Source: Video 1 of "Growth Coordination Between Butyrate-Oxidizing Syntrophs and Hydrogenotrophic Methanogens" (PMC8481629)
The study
The authors pair bacteria that oxidize butyrate with methanogens that use the hydrogen released, and examine how the two partners grow and interact in batch cultures and microfluidic chips.

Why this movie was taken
It is one of three chip tests differing in which cells are loaded and in what order. Per the caption, Syntrophomonas wolfei was injected first and the chip tilted to put more cells in the left well; the chip was levelled, remaining channel cells were washed out, and Methanococcus maripaludis was pumped in for 2 h. The medium contained 10 mM butyrate. The two panels appear to be the left and right wells flanking the flow channel. The image is grey with no fluorescent label, so no colour identifies species. Printed clock 00h:02min to 01h:58min; its zero point is not stated. Scale bar 10 µm.

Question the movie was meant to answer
How are cells distributed in the two wells over time, and do the wells differ?

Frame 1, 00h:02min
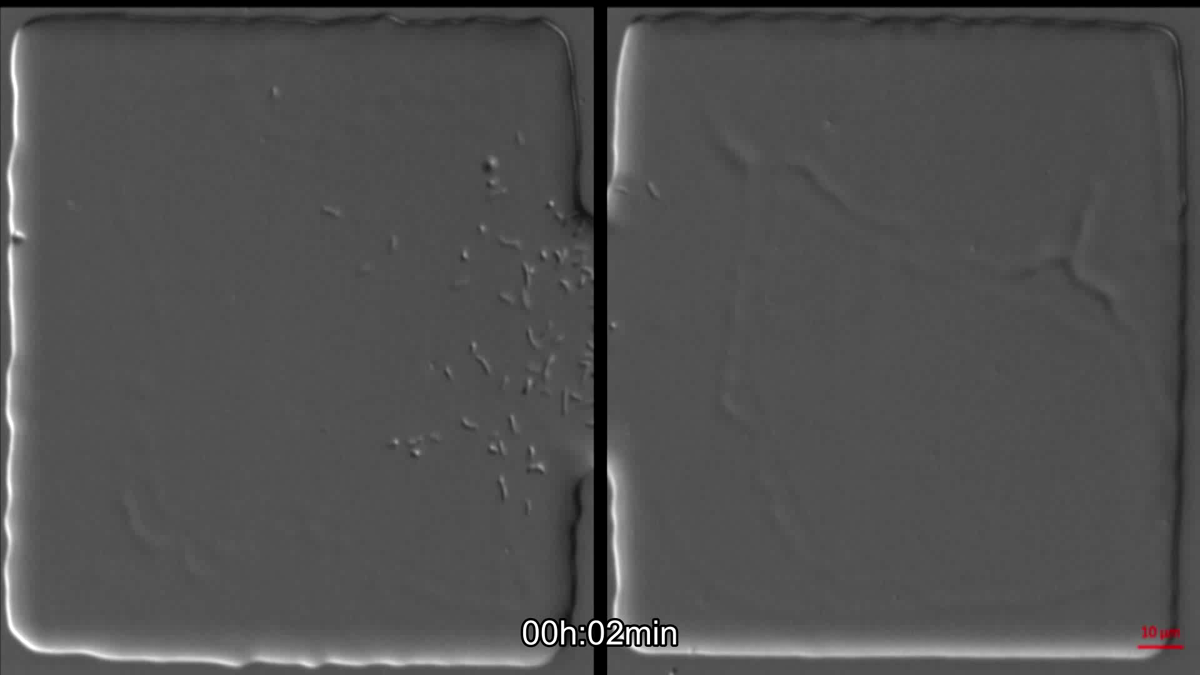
The system is an obligate partnership built on hydrogen transfer. *Syntrophomonas wolfei* oxidizes butyrate to acetate and releases electrons as hydrogen or formate, a reaction that yields energy only while those products stay scarce. *Methanococcus maripaludis* keeps them scarce by using them to reduce CO2 to methane. Because the hydrogen travels by diffusion, each cell's distance to its partner should affect the exchange. The chip asks where the cells settle when the bacteria are loaded first, biased to the left well, and the methanogen follows through the channel.

Now the left well holds several dozen cells, crowded at its mouth and thinning inward, while the right well has only a few near its entrance. That asymmetry fits the tilted loading, and the crowding suggests that most cells settled soon after entering. Many are short, sometimes slightly curved rods a few micrometres long, as known for *S. wolfei*. The smaller round bodies could be methanogens, which are coccoid, but also rods seen end-on. Without a label, and with the clock's zero undefined, I cannot tell whether *M. maripaludis* has arrived. A single frame shows neither motility nor growth, and nothing here reports butyrate use or methane production.

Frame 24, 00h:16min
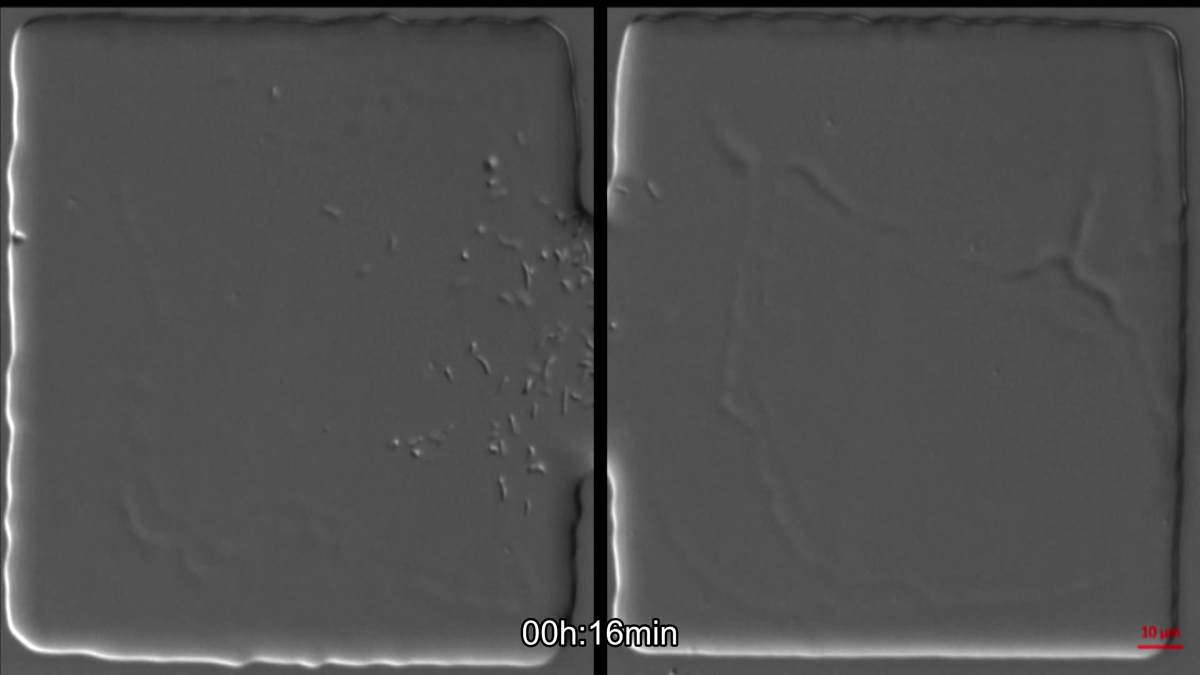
Most settled cells are held in place, probably by adhesion to the well floor, but a few exchange with the fluid. Over 14 minutes most scattered rods, the small groups deeper in the left well and the few cells at the right well's entrance keep their positions and orientation. A freely suspended cell this size would wander tens of micrometres by Brownian motion in that time, so settling without attachment is a weaker explanation. Yet a curved rod between the left crowd and its inner group fades away between about 00h:06min and 00h:12min, probably by detaching, and another rod lands nearer the mouth by about 00h:10min. Within the crowd, one rod gives way to several fainter bodies.

Gains and losses nearly balance, so the left-biased distribution persists with no influx into either well. *M. maripaludis* is known to swim, but no swimmer is evident; one could pass between frames. The lack of visible division is expected, since a coculture of these two species took 57 h per generation (PMC6093938). Immobility need not block exchange: hydrogen diffuses across a well in seconds, though whether any is being made or consumed remains unseen.

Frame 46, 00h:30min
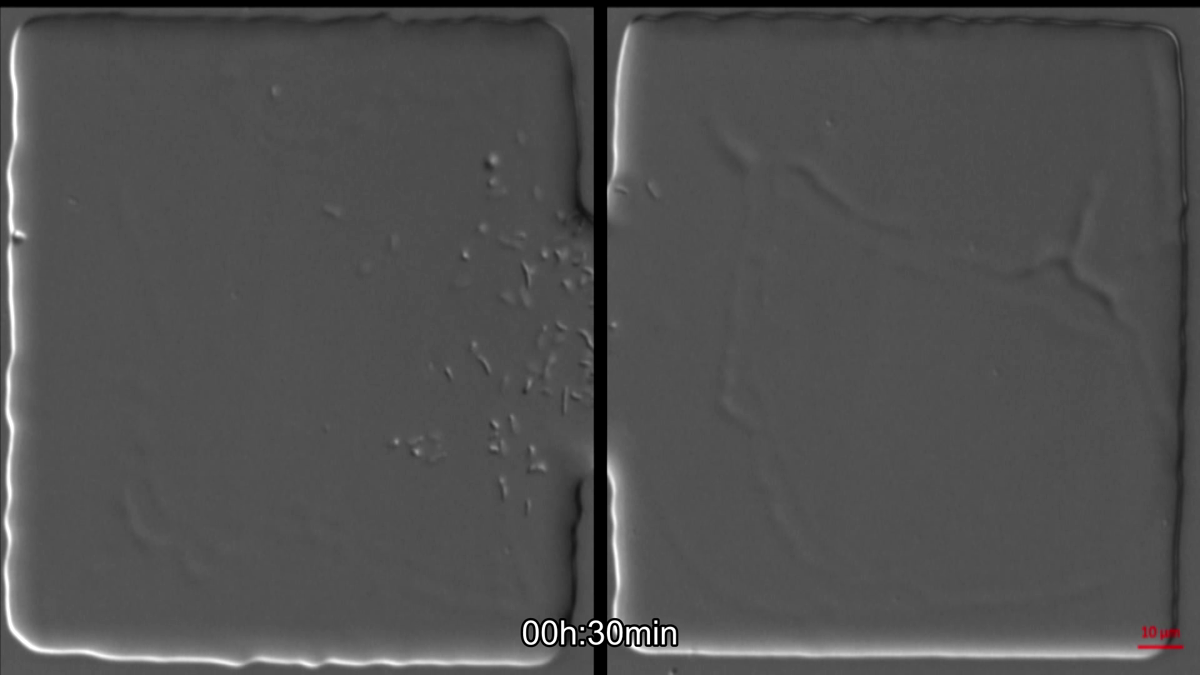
The two populations are nearly unchanged in number, while a few individual cells still come and go, so attachment is strong but reversible. Most isolated cells and small groups in the left well, and the few at the right well's entrance, keep their places for another 14 minutes. The inner group below the left mouth gains one or two faint elongated bodies from about 00h:20min, a body settles firmly above a neighbouring pair, and the rod that had landed near the mouth is gone by about 00h:22min. Bodies within the crowd and along the channel edge also rearrange. Such one-at-a-time exchange fits cells detaching and landing from the fluid, and it is far too fast for division.

No population builds up inside either well. If *M. maripaludis* is already being pumped past, few cells are entering and staying. The wells are side pockets, so flow probably weakens inside and entry would depend on diffusion, swimming or settling. Alternatively, the methanogen may not have arrived yet. Any hydrogen partnership therefore still lacks an identifiable second partner.

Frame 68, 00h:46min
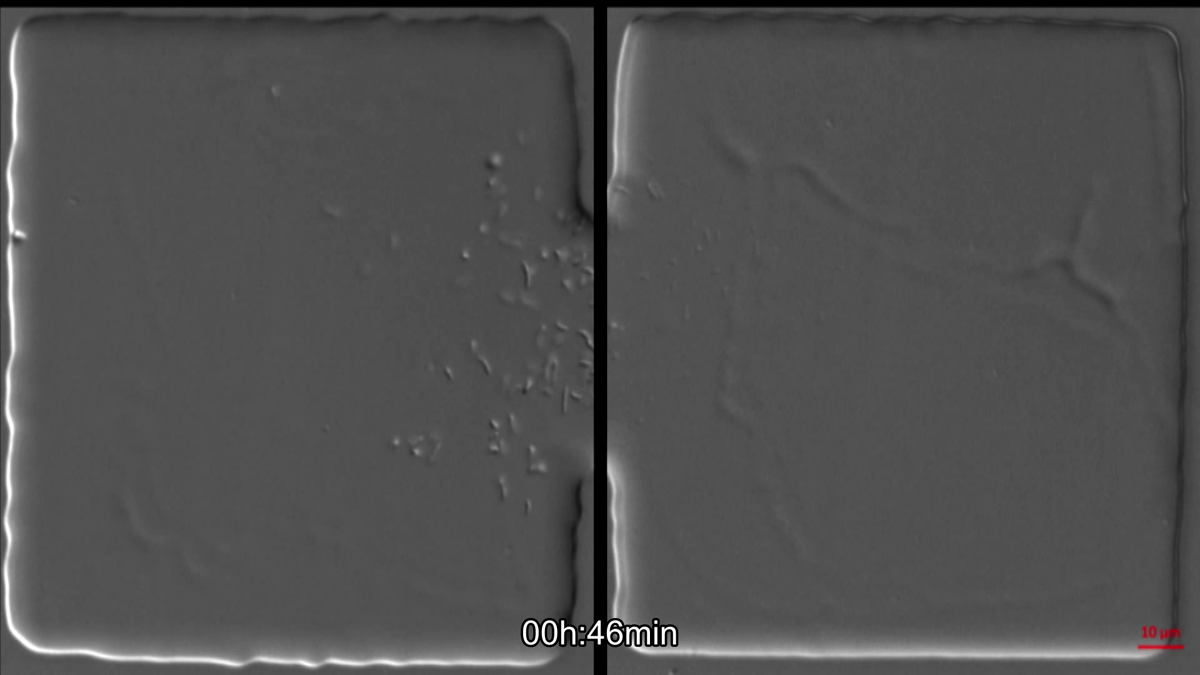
The left well's cells remain attached with little exchange, and the right well's population cannot be followed through this moment. Faint, cell-sized specks now dot the area just inside the right entrance, where the floor was nearly bare through 00h:44min. A second outline of the right well's wall appears with them, while the left well stays as it was, so one view of the right well is probably giving way to another. The specks may therefore be cells that settled during unrecorded time, or that lay out of focus before, and their appearance should not be read as an arrival at this minute. Division is excluded at this speed.

In the left well, the scattered rods and deeper groups stay put. Within the crowd at the mouth, one elongated group becomes more distinct from about 00h:40min and a small body joins beside it, suggesting that a few cells joined or shifted there. The specks on the right thin out inward, as expected for cells entering from the channel. Their species is unknown, and hydrogen exchange remains unseen.

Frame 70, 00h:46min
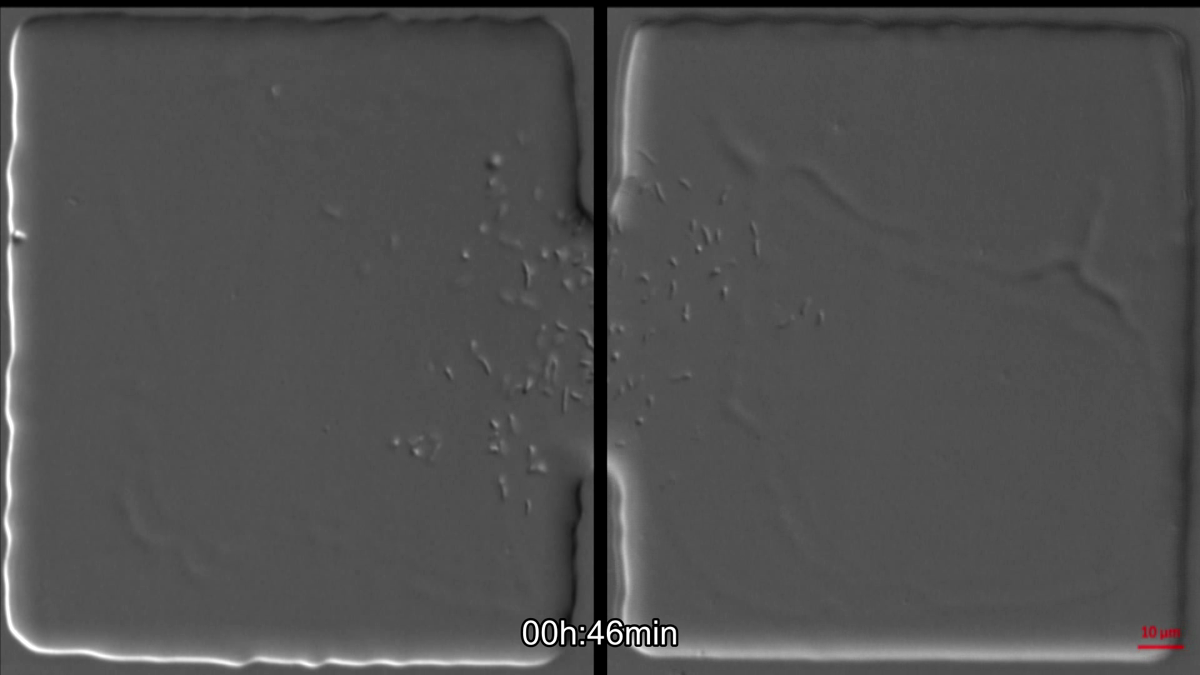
The right well holds a settled population of roughly 50 cells, but the movie does not show when they arrived. The clock stays at 00h:46min while dozens of bodies strengthen in place, and the well's walls and floor marks shift together by about 2 µm. A shift of the whole well points to a break in the right-hand record and a re-taken view, so these cells could have settled during unrecorded time, come into focus, or both. A few cells seen earlier at the entrance keep their place relative to the walls, which indicates that attached residents survived the break.

Many of these cells are short rods like those on the left, so *S. wolfei* is a reasonable guess, though rounder bodies remain ambiguous. They too are densest near the mouth, with a few about 45 µm inside, as expected if cells entered from the channel and soon settled. The left view has not been renewed, so the two panels may no longer show the same stage, and their similar numbers say little about the loading bias. Bacterial hydrogen producers may occupy both wells; methanogen arrival remains unestablished.

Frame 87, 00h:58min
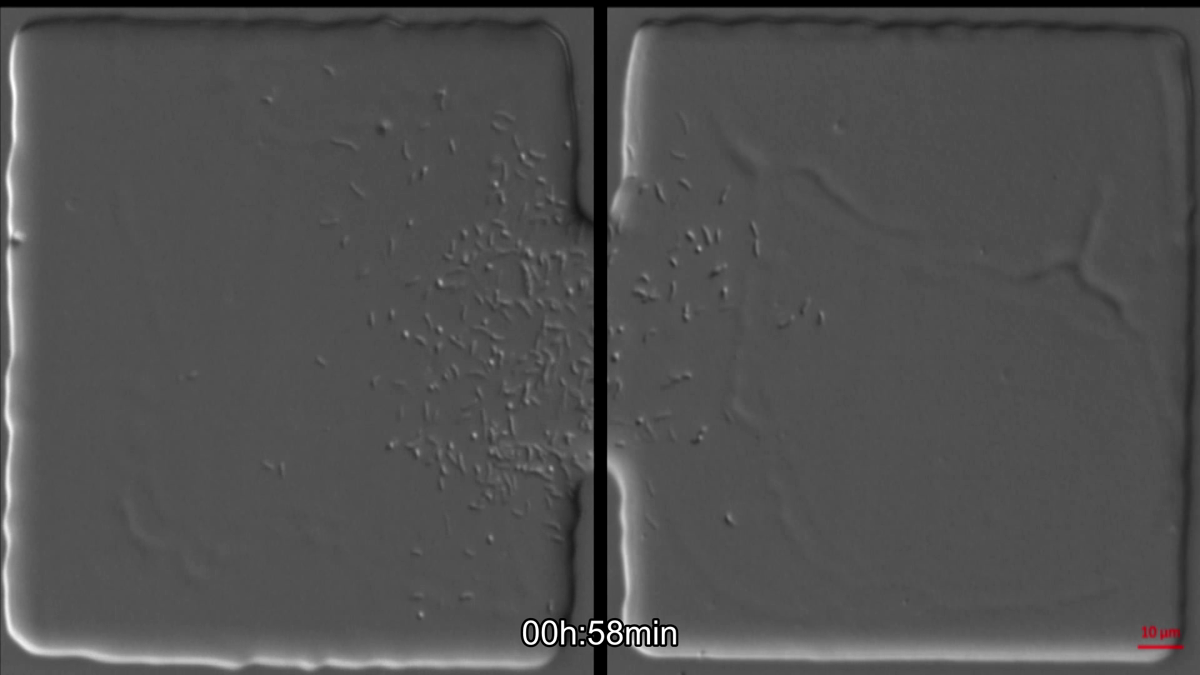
The left well now shows about 200 resolved cells, at least three times the right well's count, so the left bias expected from tilted loading is strong. When the left cells arrived is not recorded. The left image stays exactly unchanged from about 00h:50min to 00h:56min, then gives way within about two minutes to a view with slightly displaced, softer wall edges and a far denser crowd. This points to a break in that well's record. Several earlier residents keep their places, now with many new neighbours between them. Since many residents were already sharp, refocusing alone is a weak explanation and cells probably settled during unrecorded time. In the companion movie of *S. wolfei* alone, a well gained about 40 cells in five minutes with no change of view, so rapid influx is also plausible. Division is far too slow.

The right well is recorded continuously here and exchanges cells. Its established rods stay fixed, a handful of bodies join, including one further in from about 00h:52min that remains, and a few near the lower entrance leave. That fits entry followed by reversible attachment. Many cells on the left are rods, suggesting *S. wolfei*; *M. maripaludis* remains unidentified.

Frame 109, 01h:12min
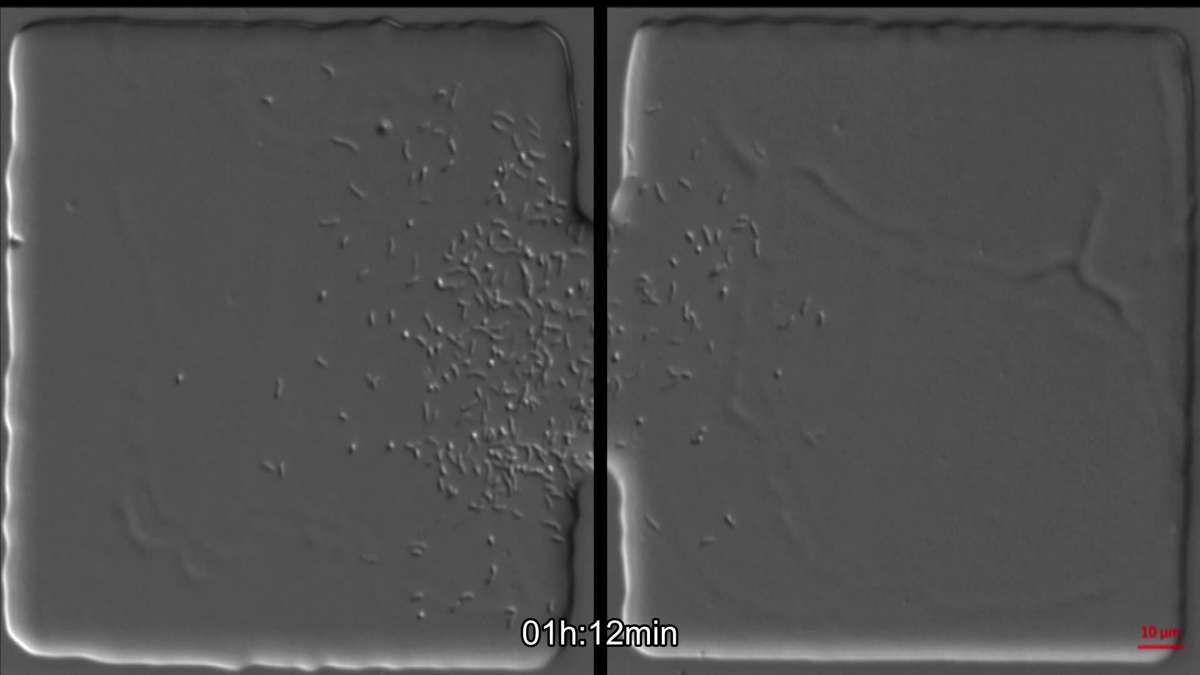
Both wells are now gaining cells one or a few at a time, with no burst, and some cells stop only briefly. In the left well, single bodies appear and stay at the thin inner edge of the crowd and above and below it. A small round one holds its place from about 01h:00min, roughly 90 µm from the mouth, and a rod settles about 65 µm in by 01h:10min. A few also lodge on the right, up to about 45 µm in. Growth cannot explain new cells in isolated spots within minutes. Diffusion alone would rarely carry a cell 90 µm in 14 minutes, so swimming or weak flow followed by settling is more plausible. *M. maripaludis* swims, making it a candidate, but I see no tracks, and a faint body already lay near that deep spot at 00h:58min.

Most of the left crowd stays fixed, so these are resident, probably firmly attached cells. New contacts are less secure: several bodies at the right well's lower entrance disappear, and a rod nearly 40 µm in on the right rests from about 01h:06min to 01h:10min and is then gone. The strong left bias persists.

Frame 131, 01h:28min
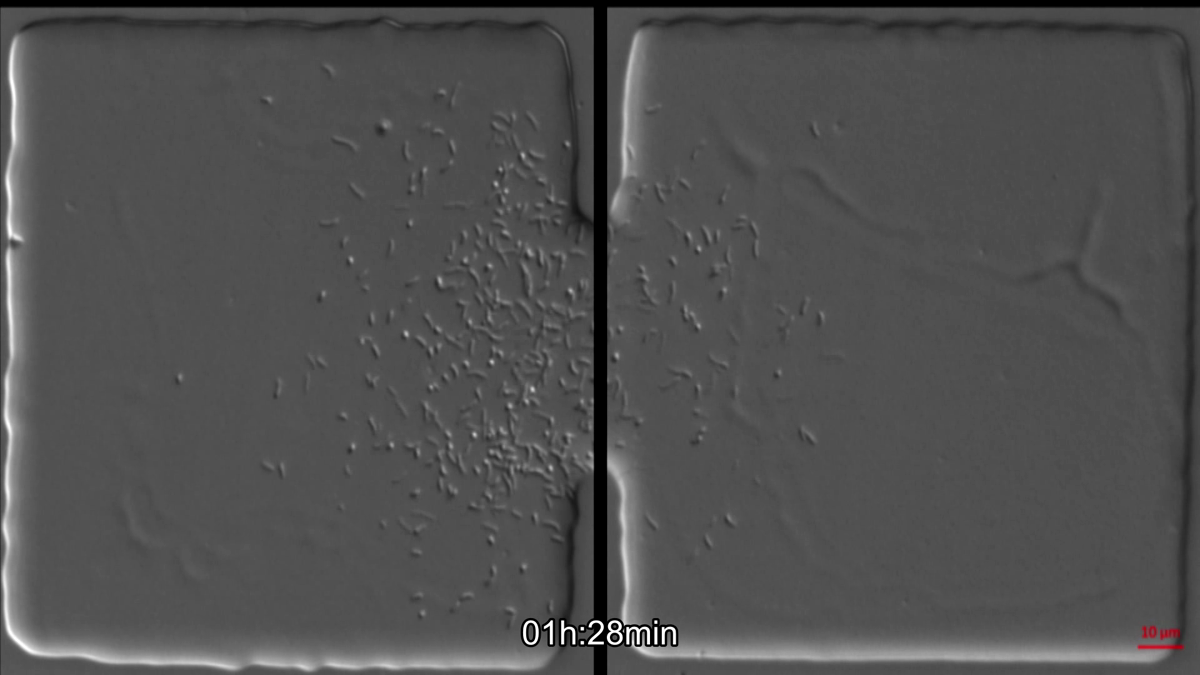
Both wells keep recruiting cells piecemeal, through brief stops as well as lasting attachment, and the left well still holds roughly three times more. In the left well, rods and round bodies join the crowd's inner fringe and the sparse area below it, while most residents stay fixed, including the lone round body deep inside. The right well keeps a few near its entrance and along its sparse edge, including a rod about 43 µm in. Other rods rest for a few minutes and leave, so first contact with the floor often fails to become firm adhesion. A faint rod about 50 µm in on the right has only just appeared and may be one of these. Isolated arrivals over 16 minutes again argue against division.

Several newcomers are clearly elongated, which suggests that *S. wolfei* is still arriving or being redistributed. In the companion movie with *S. wolfei* alone, both wells also gained cells, so late recruitment does not require *M. maripaludis*. A bright round body appears within the left crowd by about 01h:18min and stays; it could be a methanogen, a coccus about 1 µm across (PMC4902934), or a rod standing on end. If methanogens do lodge there, they would sit within micrometres of many possible hydrogen producers, whereas those on the right would have fewer close partners.

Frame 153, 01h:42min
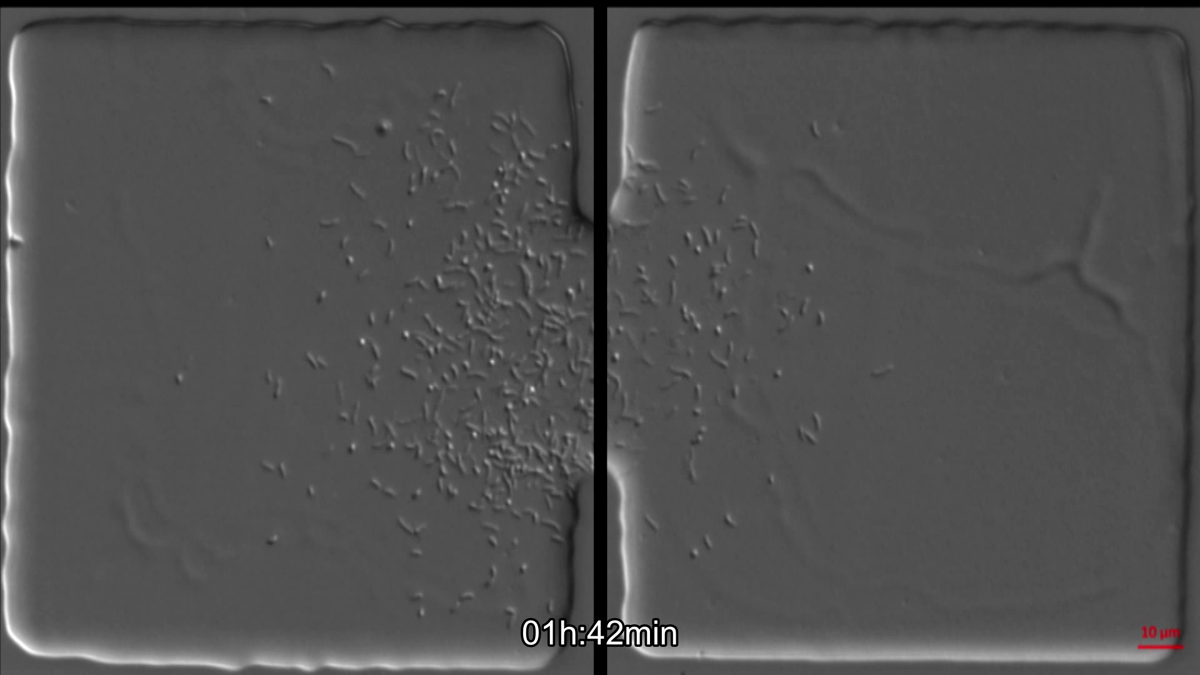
Slow recruitment continues in both wells and reaches further in on the right, with the left well still holding nearly three times more cells. On the left, a bright round body lodges at the crowd's inner fringe by about 01h:30min and stays, and single cells settle on sparse floor up to almost 70 µm from the mouth, within the depth range already occupied there. On the right, a rod settles nearly 60 µm in during the last few minutes, deeper than the cells held there before, while others join the sparse edge and the lower entrance. Several more rods stop for a few minutes in either well and then leave. Most residents keep their places, so the spread comes mainly from cells landing from the fluid, not from attached cells migrating or dividing.

Some newcomers settle beside existing cells, including an elongated one below a short row in the right well. This could be cell-to-cell adhesion, or simply chance. Rods remain likely *S. wolfei*; the round body could be *M. maripaludis* or a rod on end. Partner pairing and hydrogen exchange remain unshown.

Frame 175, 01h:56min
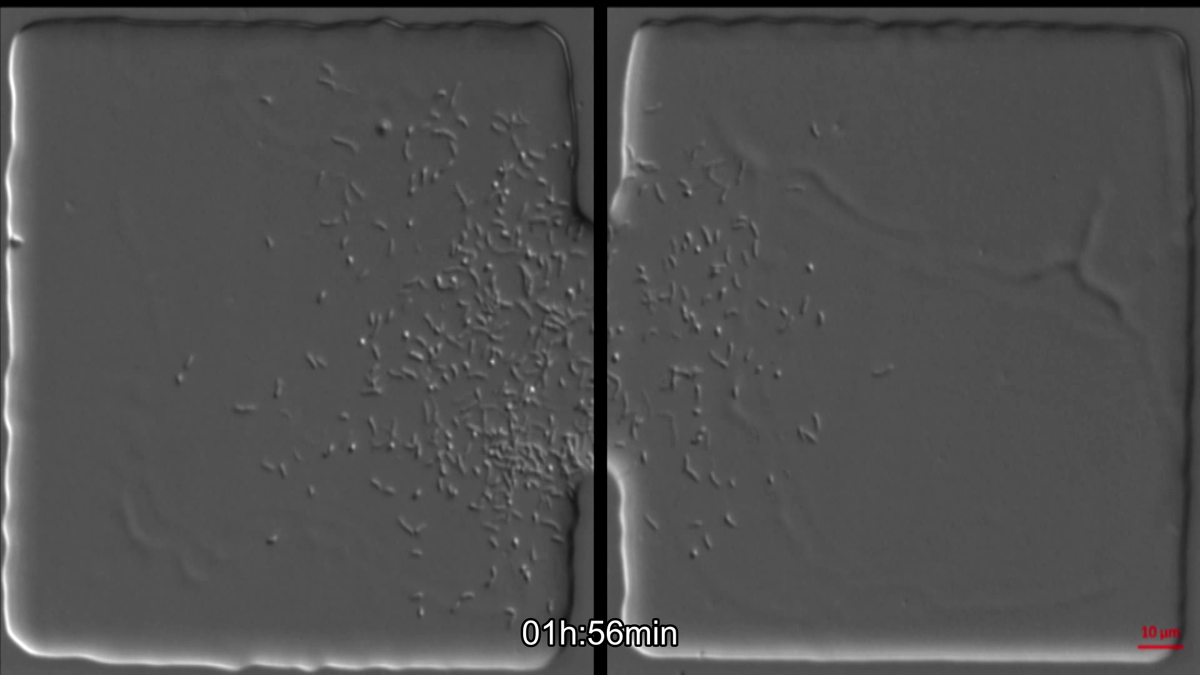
Cells are still being recruited into both wells, but many only touch down for a few minutes. In the left well, a rod appears by about 01h:46min within a few micrometres of the lone round body some 90 µm in, and stays. Between about 01h:44min and 01h:56min, a succession of rods rests on the sparse floor 65-75 µm in; some fade within minutes, while one about 73 µm in holds from around 01h:50min. These could be different cells or one cell repeatedly letting go and landing again, as the images are too far apart to tell. Landing so close to a lone cell on nearly empty floor hints at cell-to-cell adhesion, but a single case could be chance. It could be a bacterium beside a methanogen, though shape alone cannot establish that.

On the right, several rods join between the entrance and the sparse edge, forming a small angular group by about 01h:50min, while the deep rod from the last interval stays put. A few bodies at the sparse edge come and go. Lasting arrivals still exceed losses, and the left bias survives to nearly two hours at about threefold. Whether the partners exchange hydrogen remains unseen.

